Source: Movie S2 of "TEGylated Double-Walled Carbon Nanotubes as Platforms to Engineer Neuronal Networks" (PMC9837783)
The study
The authors make porous, electrically conductive, polymer-free 3D scaffolds from double-walled carbon nanotubes, either pristine or chemically cross-linked with a triethylene glycol derivative (X-DWCNT). They grow dissociated hippocampal cells (neurons and glia) from 2- to 4-day-old rats on them and compare the cultures.

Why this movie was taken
It is a live recording of a culture on the cross-linked X-DWCNT scaffold after 8-10 days in vitro; Movie S1 is the counterpart on pristine nanotubes. Cells are loaded with the calcium dye Oregon Green 488 BAPTA-1 AM (shown in grey, brighter when cytoplasmic calcium rises). The text cites the movie for spontaneous activity, so it is probably in plain saline without drugs, but this is not stated for the file. Single panel, widefield fluorescence, 20x water-immersion objective, room temperature. The described field is 409.6 µm wide, about 0.8 µm per pixel if uncropped. Images were acquired every 150 ms; the movie's playback interval is not stated, and the frames shown have no clock or scale bar.

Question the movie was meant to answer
What spontaneous calcium activity, if any, do cells on the cross-linked scaffold show, in which cells, and how is it related in time between cells?

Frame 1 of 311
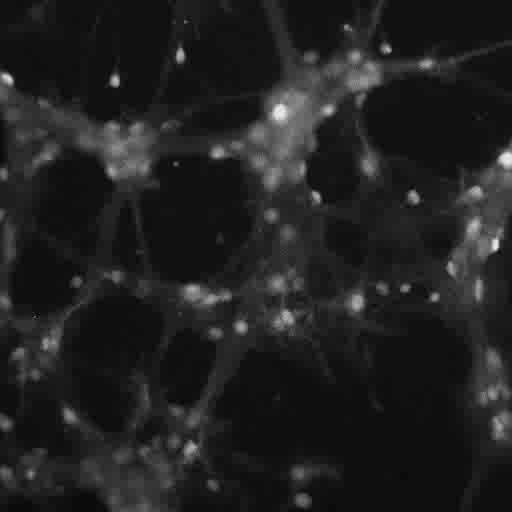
Hippocampal neurons and glia have colonised the cross-linked nanotube scaffold as a network of clustered cell bodies joined by bundles of processes, which span dark, cell-free gaps that are probably pores or uncolonised scaffold. Round somata roughly 10 µm across, if the field is uncropped, pack into knots at the junctions, while cables of neurites, probably with glial processes, link one knot to the next. A few cells sit apart, one on a thin process hanging from the upper cluster.

In such cultures, neurons firing bursts of action potentials open voltage-gated calcium channels, and calcium entering through these and through NMDA receptors brightens Oregon Green BAPTA-1 within a frame or two; pumps and exchangers then clear it over seconds. Synaptically coupled neurons tend to rise together, whereas astrocytes typically show slower, less synchronous rises from internal stores. Timing and shape will therefore help to show who is active and whether the cells are connected.

For now the cells hold dye, so most have esterase activity and intact membranes, but one frame cannot show whether any is active. The brightest somata may have raised calcium, heavier dye loading or poor health, and the diffuse glow over the knots is probably out-of-focus cells stacked in depth.

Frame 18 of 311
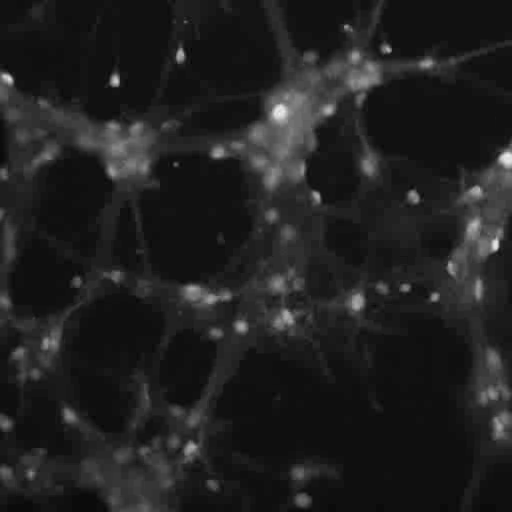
The network is nearly quiet over this stretch, about 2.5 s if the movie keeps every acquired frame: no knot or connecting cable rises as a whole and no large, lasting calcium transient appears. One possible exception comes at the very start. In the small cell cluster at the end of the central chain, one of a close pair of somata is brighter for about three frames and falls back by frame 5. That could be brief neuronal firing, but the opening frames are also where the file is still building up its detail, so I would not rely on it.

A few seconds is short enough to fall between two spontaneous bursts, so the silence does not mean that the neurons are inactive or unconnected. Isolated spikes could also be missed, because each adds only a little calcium to a soma and glow from cells stacked in depth dilutes the signal.

The brightest somata, such as the one in the large upper knot, hold level. A neuron caught just after a burst should have started to dim as pumps and exchangers cleared its calcium, so heavy dye loading or chronically raised calcium is more likely than a passing response.

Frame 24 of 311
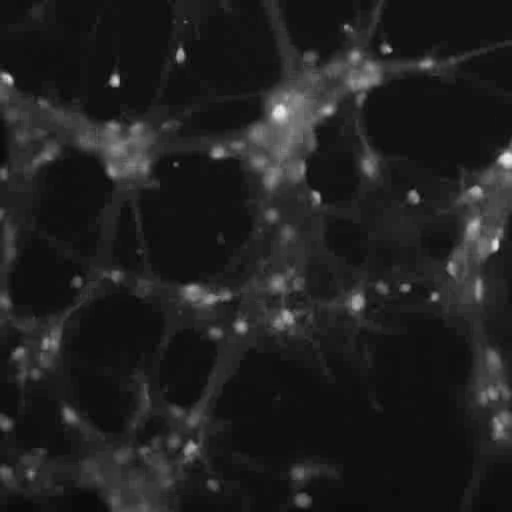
One cell becomes active while the rest of the network rests: in the small cluster at the end of the central chain, away from the packed strand, a soma brightens by about 15% between frames 19 and 20 and is only slowly fading by frame 24. If every acquired frame was kept, it rose within about 150 ms and then stayed high for at least 0.6 s. The abrupt start fits spikes opening voltage-gated calcium channels in a neuron; the slow fall could reflect continued firing, slow clearance, or an astrocyte's store release.

The somata around it do not clearly follow, so there is no sign that it recruited neighbours. Glow over the knots and cables also strengthens by only a few percent for single frames, at 19 and 23, and then drops straight back. Calcium bound to this dye could hardly clear from so much tissue in one frame, so a flicker in illumination is more likely than a burst in neurites or buried neurons.

The brightest soma in the large upper knot holds its level, which further supports heavy dye loading or chronically raised calcium.

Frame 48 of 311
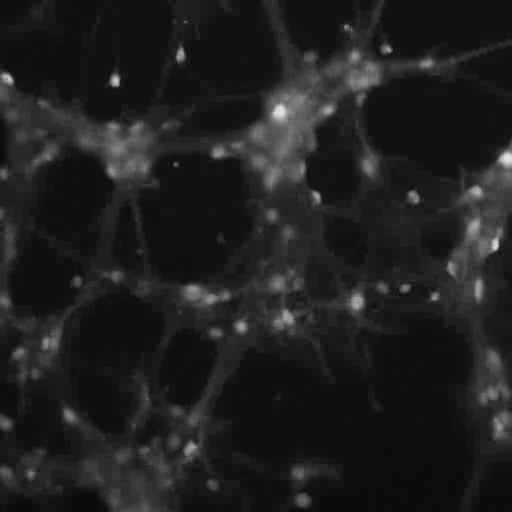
Several single cells fire at different moments across these 24 frames, about 3.6 s if every acquired frame was kept. The elongated soma low in the packed strand rises by about 13% and falls again between frames 29 and 39, then rises a second time around frames 46-48. A soma in the knot farthest from the large upper one brightens sharply at frames 35-36, and a cell at the margin of the field rises twice between frames 35 and 46. The clearest is the chain soma nearest the strand: it climbs by about 30% from frame 38 to a peak at 42 and has lost most of that rise by 46. The active soma in the end cluster is also returning to rest by about frame 36.

Rises lasting a few hundred milliseconds to a second, with decay over a similar time, fit short trains of spikes admitting calcium through voltage-gated channels, followed by clearance by pumps and exchangers. The slower climbs suggest several spikes adding up, though astrocyte store release is not excluded without markers.

The onsets are spread over more than two seconds and the knots do not rise as a whole, so this is asynchronous activity. Dissociated hippocampal cultures can leave several seconds to tens of seconds between network bursts, so one could still follow.

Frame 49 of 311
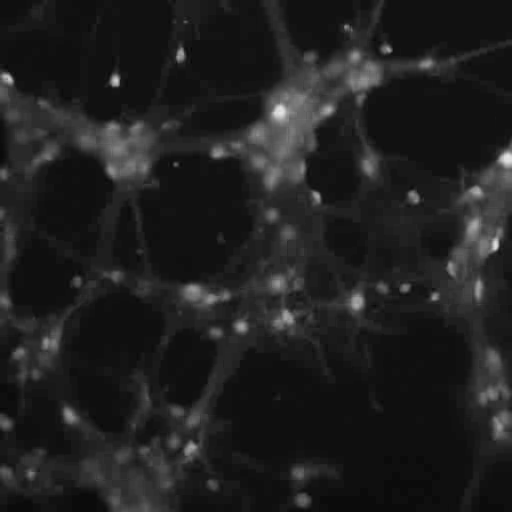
Much of the tissue brightens slightly together, the first candidate for a network burst here. Between adjacent frames, about 150 ms if every acquired frame was kept, somata at the edge of the large upper knot, the round cells below it and the glow of knots and cables around them gain a few percent and stand out more clearly.

A near-simultaneous onset in separated cells would fit a burst spreading by synaptic excitation, with spikes opening voltage-gated calcium channels faster than pumps can clear the calcium. Astrocyte waves would usually build more slowly and spread from cell to cell.

A flicker in illumination fits at least as well, because the step is small, is shared by diffuse glow as well as somata, and resembles the one-frame brightenings at frames 19 and 23. The isolated cells on thin processes barely change, but that does not exclude a lamp change: compression readily suppresses a step of a few percent in a small cell surrounded by dark. A burst is therefore only possible unless the rise continues and then decays over about a second.

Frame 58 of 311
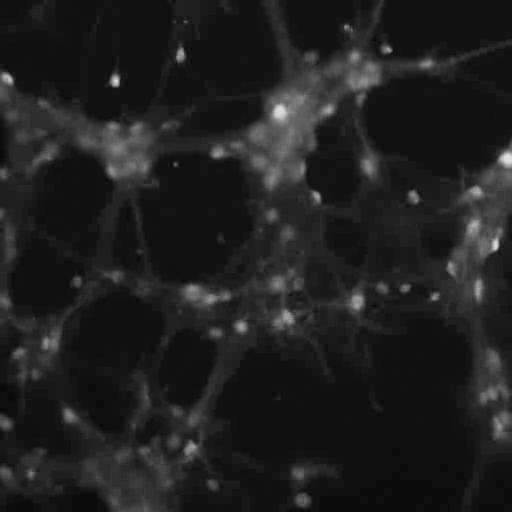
One neuron, probably, fires strongly: a soma in the packed strand opposite the large upper knot brightens by about a third between frames 51 and 53, stays high through 55 and is back near its starting level at 56-58. If every acquired frame was kept, it rose within two frames, about 0.3 s, and was cleared within another half-second. Such a fast rise fits calcium entering through voltage-gated channels during one or a few action potentials and then being removed by pumps and exchangers; astrocyte store release usually takes longer.

The branched cell in the middle of the central chain makes a smaller rise, about 7%, at the same frames 52-53 and is back by 56. That could be a shared synaptic input, but one small coincidence between distant cells is weak evidence. The cell hanging on a thin process from the upper cluster rises more slowly, by about 14%, from frame 54 to 57. The elongated soma lower in the strand stays quiet until about frame 57, when it starts to brighten.

The knots do not rise as a whole, so no burst is recruited. The slight shared step at frame 49 largely faded within two or three frames without growing, so it was probably flicker.

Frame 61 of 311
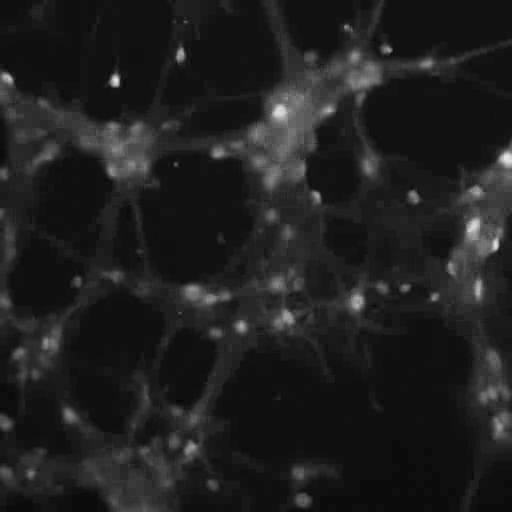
A neuron in the packed strand opposite the large upper knot, the one that fired around frame 52, shows a second calcium rise: its soma brightens by about a quarter between frames 60 and 61. If every acquired frame was kept, the two onsets are about 1.35 s apart. The abrupt step again fits spikes opening voltage-gated calcium channels, and the repeat suggests an unusually excitable neuron or one with recurring synaptic drive.

Just before this, glow over the knots, the cables and the haze between them strengthens by roughly 12% at frames 59-60 and falls straight back at 61. Calcium held by this high-affinity dye could not plausibly clear from so much tissue in one frame, so a brief illumination flicker is the likelier cause, and the small, isolated cells that seem to miss it are those in which compression hides such a step most easily.

A few cells do not fall back with the rest. The elongated soma in the same strand and the chain soma nearest it remain about 10% above their levels at frame 58, and an isolated cell on a thin process near the neighbouring knot is still brightening at 61. These are probably real calcium rises beneath the flicker, within about half a second of the strand neuron. No general burst has followed.

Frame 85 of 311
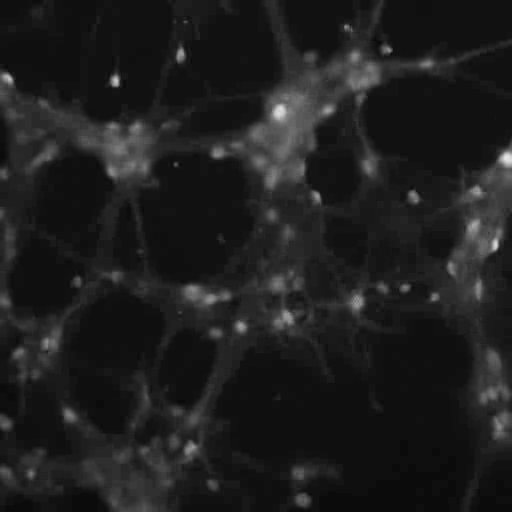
Neurons in several parts of the network take up calcium one after another, the densest episode so far. The strand neuron's second transient holds to frame 64 and is near resting level by 67, about 0.9 s after onset if every acquired frame was kept. The chain soma nearest the strand, toward which the chain runs, peaks at frame 63, almost 40% above its level before the episode, and is back by about 68. The isolated cell on a thin process near the neighbouring knot peaks at 61-62 and fades. A soma in the end cluster, at the opposite end of the chain, rises by about a third from frame 63 to 66 and has cleared by about 70. The elongated strand soma flashes again at 66-67, the round soma in the chain rises by about 10% at 67-70, and a soma at the strand's near end rises at 70.

These fast rises and subsecond decays fit neurons firing short trains and then clearing calcium. Onsets spread over about 1.3 s are too staggered for an ordinary synchronous burst, but could reflect slow, partial recruitment through synapses, or independent firing that happens to overlap.

Later, a round cell at the lower end of the large upper knot fires at frame 75, and one at the neighbouring knot's edge at 78-79 and again around 84. The knots never rise as a whole.

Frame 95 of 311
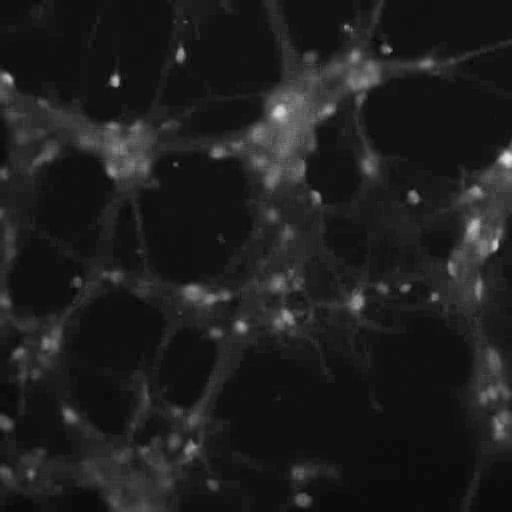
A small cell between the large upper knot and the middle of the central chain gives the strongest response of this stretch: it brightens abruptly at frame 87, by about 40%, stays high to about frame 91 and is falling back by frame 95. If every acquired frame was kept, calcium rose within about 150 ms and stayed raised for about a second, which fits a train of spikes in a neuron better than a slow astrocyte rise.

The packed-strand neuron that fired twice before is probably starting a third event, since its soma steps up by about 12% between frames 94 and 95. Its decay has yet to be seen. A third event would fit recurrent spiking in an excitable cell or one with recurring synaptic drive.

Glow and somata across the knots and cables also brighten by about 5% at frame 87 and again at 93-94, each time dropping back within one or two frames. These tissue-wide steps are too brief for calcium clearance and are probably illumination flicker; they explain why a soma on the edge of the large upper knot seems to become more distinct. Apart from them, activity stays local, without a network burst.

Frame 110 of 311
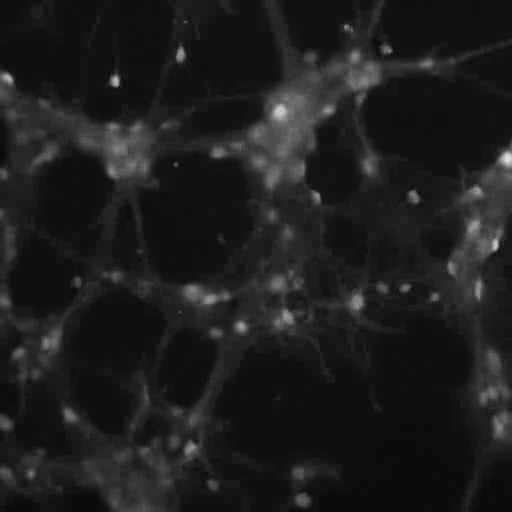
The neuron in the packed strand clears its third calcium load, which confirms a real transient: its soma stays bright from frame 95 to 98, is falling at 99-100 and is at its resting level by about 101. If every acquired frame was kept, the whole event lasts about a second, like the first two and as expected when pumps and exchangers remove calcium after brief spiking. Its events are irregular: the first two began 1.35 s apart, the third about 5 s later, which suits fluctuating synaptic drive or variable excitability better than a regular pacemaker.

Other cells fire in the same second. At frame 101 a soma on the cable beyond the neighbouring knot brightens by about a third for three frames, and the soma at the strand's near end rises by about 17% and settles by 106. The elongated strand soma follows, rising by about a fifth between frames 104 and 106 and fading by 110. The smaller of the touching somata in the chain steps up at 110.

Three strand somata thus respond within about 1.5 s, in sequence rather than together. Synapses between them could do this, as could independent firing. No knot rises as a whole, so there is no network burst.

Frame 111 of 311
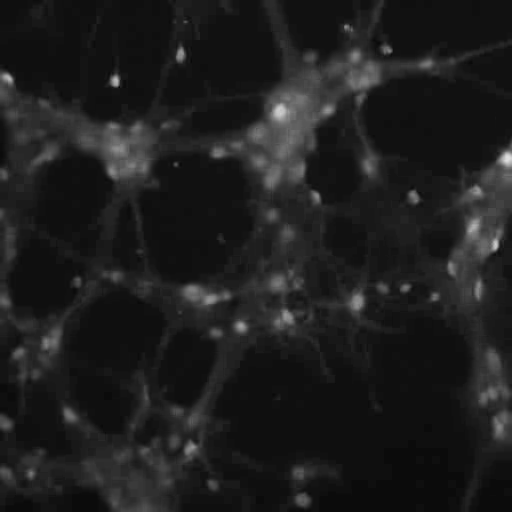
The strand neuron is probably starting a fourth calcium rise: its soma steps up by about 13% in this single frame, about 150 ms if every acquired frame was kept, well beyond the small change around it. The smaller of the touching somata in the chain, which rose one frame earlier, stays high. Both steps are abrupt enough for spikes opening voltage-gated calcium channels, and their near coincidence could reflect shared synaptic drive or chance.

Neurons and glow in the large upper knot, the neighbouring knot and the cables also brighten slightly together, by about 3%. A near-simultaneous onset in joined knots could be a synaptically driven burst, whereas an astrocyte wave would usually spread more slowly. However, the same faint, tissue-wide step has come and gone several times, as at frame 49, and the steadiness of the small isolated cells cannot exclude a lamp flicker, because compression hides such small steps in them.

A burst therefore remains only possible unless these knots rise further and then decay over about a second; the strand neuron's own event is the more secure.

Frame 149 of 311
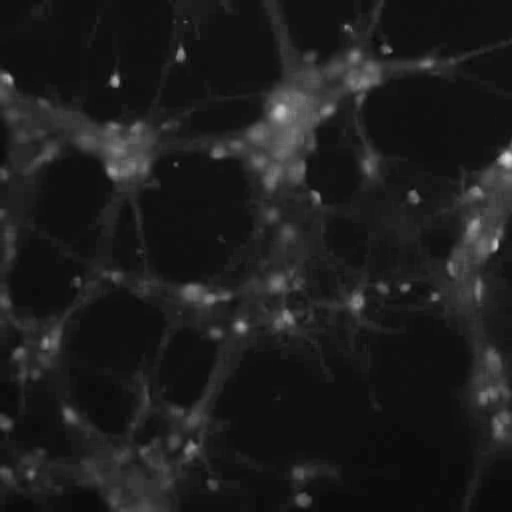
Individual neurons fire repeatedly over these 38 frames, about 5.7 s if every acquired frame was kept. The strand neuron completes a fourth transient, peaking about a third above rest at frame 114 and gone by 118, and has a fifth at 126-131. The elongated soma below it rises at 128-129, two frames after that fifth onset, and the soma at the strand's near end is raised from about 120 to 130.

The smaller of the two touching somata in the chain is the most regular: after its rise at 110 it brightens around frame 125, again by about 40% at 133-137, and once more around 146, at intervals of roughly 2-3 s, while its larger partner only declines. That fits recurrent firing with calcium cleared between bouts, from intrinsic excitability or recurring input. A soma at the neighbouring knot's edge rises abruptly, by about 30%, at frame 138, and a round cell at the lower end of the large upper knot stays raised for about 2 s from frame 130, slow enough for an astrocyte or for sustained firing.

The last frames bring two new rises, in a soma at the neighbouring knot's opposite edge and one in the strand's lower part. The shared step at frame 111 faded without growing, so it was probably flicker. Activity is frequent in single cells, but no knot rises as a whole.

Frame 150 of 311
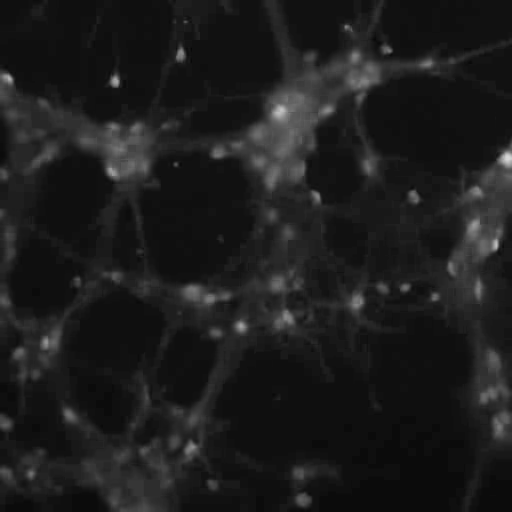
A soma at the lower edge of the neighbouring knot is in the middle of a calcium rise: it has been brightening since about frame 148 and gains a little more in this step, about 150 ms if every acquired frame was kept, to roughly a quarter above its resting level. A soma in the end cluster, the one that fired around frame 66, rises over the same frames by about 15%. Calcium building over three or four frames suggests several spikes adding up in each cell.

The two cells sit in different clusters, so their shared timing could mean common synaptic drive, but with so many cells active a coincidence of two is expected by chance.

Glow over the large upper knot weakens at the same moment. It had strengthened by a few percent in the single frame before, so this is the end of another brief tissue-wide flicker, not clearance of calcium, which takes most of a second in the strand neuron. About 22 s in on the same assumption, activity is local and asynchronous, without a network burst.

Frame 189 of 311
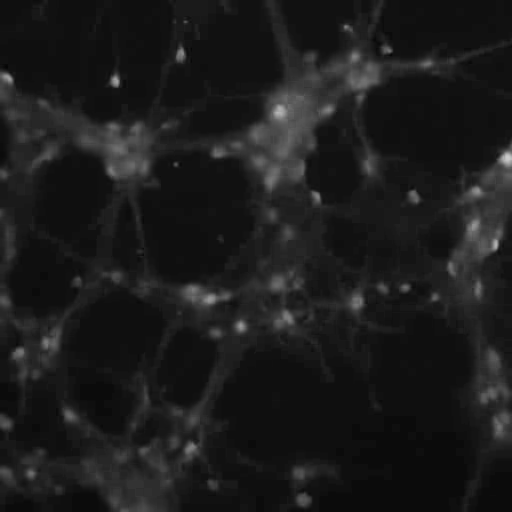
Several cells take up and clear calcium over these 39 frames, about 6 s if every acquired frame was kept. The soma at the lower edge of the neighbouring knot peaks at frame 151, about 30% above rest, and is back by about 158, so its rise was a real transient. At frame 153 the chain soma nearest the strand and the soma at the strand's near end step up in the same frame, each by about 20%, and fall by 157; the strand neuron rises at 155 and, by about 20%, again at 168, when the elongated strand soma joins within a frame. The strand and the adjoining chain may share synaptic input, although such pairings also arise by chance in so active a field.

The chain soma nearest the strand and the brightest soma in the large upper knot both rise around frame 174, hold a plateau for more than a second and fall by about 188. So the brightest soma is not unresponsive. Plateaus like these fit sustained spiking, or store release if the cells are astrocytes.

The smaller touching soma is raised from about 166 to 178 and again from 185, and a soma in the end cluster rises at 169-172 and 188. No knot brightens as a whole, so there is no network burst.

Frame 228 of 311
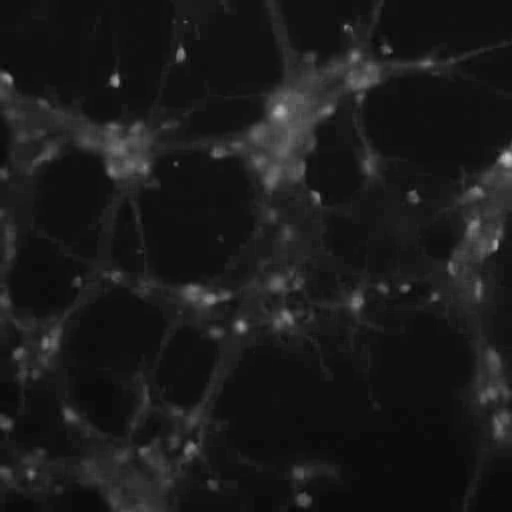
A small group of cells is active together: in the cluster at the end of the central chain, four neighbouring somata are raised over roughly frames 192-206, about 2 s if every acquired frame was kept. The strongest climbs by almost 30% to a plateau at 197-202 and falls by 209; the others rise by about 10-25%, with onsets spread over about a second. Local synaptic excitation with sustained firing could hold calcium up this way, but so could a slow astrocyte response shared through gap junctions, and the leisurely rise keeps that open. This is the best candidate for coordinated activity within one cluster; the knots and the rest of the chain do not join in.

Elsewhere cells fire singly. The chain soma nearest the strand rises around frames 197-210 and again, by nearly 20%, at 221-225. The strand neuron has another, smaller transient at 210-215, with the elongated soma below it rising two frames earlier. The branched cell in the middle of the chain steps up by about 13% at 214-217, and a soma in the knot farthest from the large upper one brightens at 227.

About 34 s in, no network-wide burst has appeared, so synchronous bursting is rare, weak or absent here, while single-cell and local activity is frequent.

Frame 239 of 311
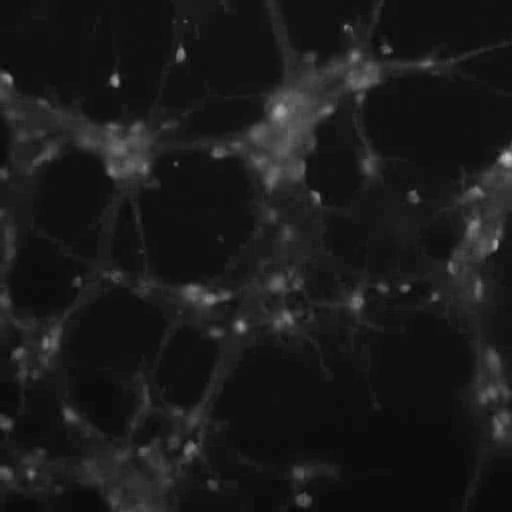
Activity is low over these 11 frames, about 1.65 s if every acquired frame was kept. The chain soma nearest the packed strand is the clearest responder: it rises by about 13% at frames 230-231, holds a plateau to 236 and drops at 237. After its earlier transients this is probably another short bout of firing, with calcium held up for most of a second by repeated spikes; store release would be an alternative if the cell is an astrocyte.

The branched cell in the middle of the chain rises by less than a tenth at frame 233 and eases by 237, too little to rely on. The soma in the farthest knot has cleared its rise from frame 227 by about 231 and steps up again at the end, at 239.

The packed strand stays quiet, the small round cells beside the active chain soma hold level and no knot brightens as a whole, so nothing here shows this cell driving synaptic partners strongly enough to recruit them.

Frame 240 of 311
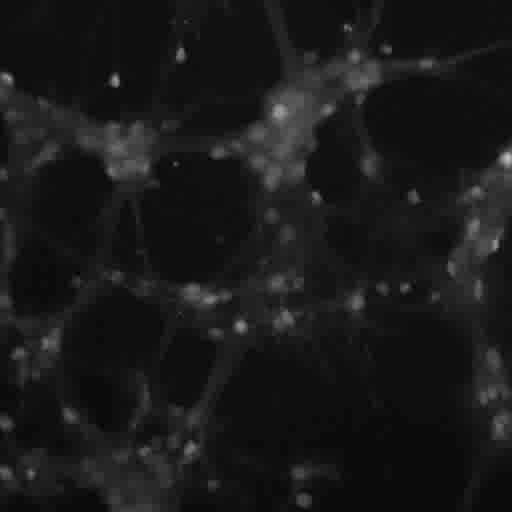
The network stays at rest: no neuron or glial cell shows a calcium change that can be trusted in this single step, about 150 ms if every acquired frame was kept. Somata in the large upper knot, the neighbouring knot and the central chain keep nearly the same brightness relative to one another, while thin neurites and soma edges blur everywhere at once, including around the isolated cells. That is a compression refresh, not dye loss, neurite retraction or calcium clearance, which took the strand neuron most of a second and affected only that cell.

The soma in the farthest knot that had just brightened holds its level through the step, so its calcium probably remains raised. The step differs from the shared changes at frames 49 and 111, which were brief brightenings of the tissue that then reversed, more like a flicker in illumination. Small rises over the next frames should be treated with caution unless one cell departs from its neighbours and then decays.

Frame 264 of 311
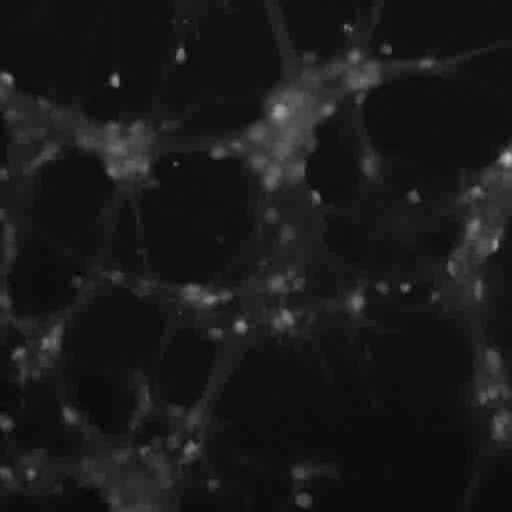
A few cells fire separately over these 24 frames, about 3.6 s if every acquired frame was kept. The branched cell in the middle of the central chain rises by about a quarter from frame 251, holds through 256 and is back near rest by 260-263. The chain soma nearest the packed strand rises by about 13% at 256-261 and then eases. Both last most of a second, as expected for short trains of spikes followed by calcium clearance; slower store release is possible if either is an astrocyte.

A soma in the end cluster rises twice, at about frames 241-245 and 250-260, and two dimmer neighbours rise with its second event, a weaker repeat of the shared activity seen there earlier. The soma in the farthest knot stays raised for about 2 s before clearing by 254, slow enough for sustained firing or for an astrocyte. The packed strand is quiet.

The rises in the branched cell and the end cluster start within a frame or two of each other, which hints at a link along the chain but is too little to show one. No knot brightens as a whole: after nearly 40 s, activity is frequent in single cells and small groups, without a network burst.

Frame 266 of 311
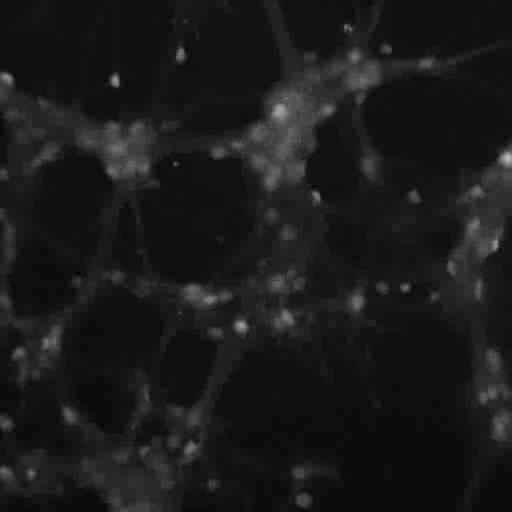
The network shows no transient that can be trusted in these two steps, about 0.3 s if every acquired frame was kept. Glow over the large upper knot, the neighbouring knot and the haze below them strengthens by roughly 8-9% at frame 265 and has mostly fallen back at 266, while most somata keep almost the same brightness relative to one another.

A synchronous burst could raise calcium in both knots this quickly, but the neurons could hardly clear it within one frame: pumps and exchangers took most of a second to do so in the strand neuron, and Oregon Green BAPTA-1, a high-affinity dye, itself prolongs the signal. Illumination flicker is therefore the likelier cause, as for the similar brief glow at frames 59-60.

The round soma in the chain steps up by about 10% at 265 and stays there, and the branched cell beside it, already rising at 264, remains about 10% higher. Small calcium rises could do this, but compression can also hold a cell at the level a flicker left it, so neither counts as an event yet. The packed strand stays quiet.

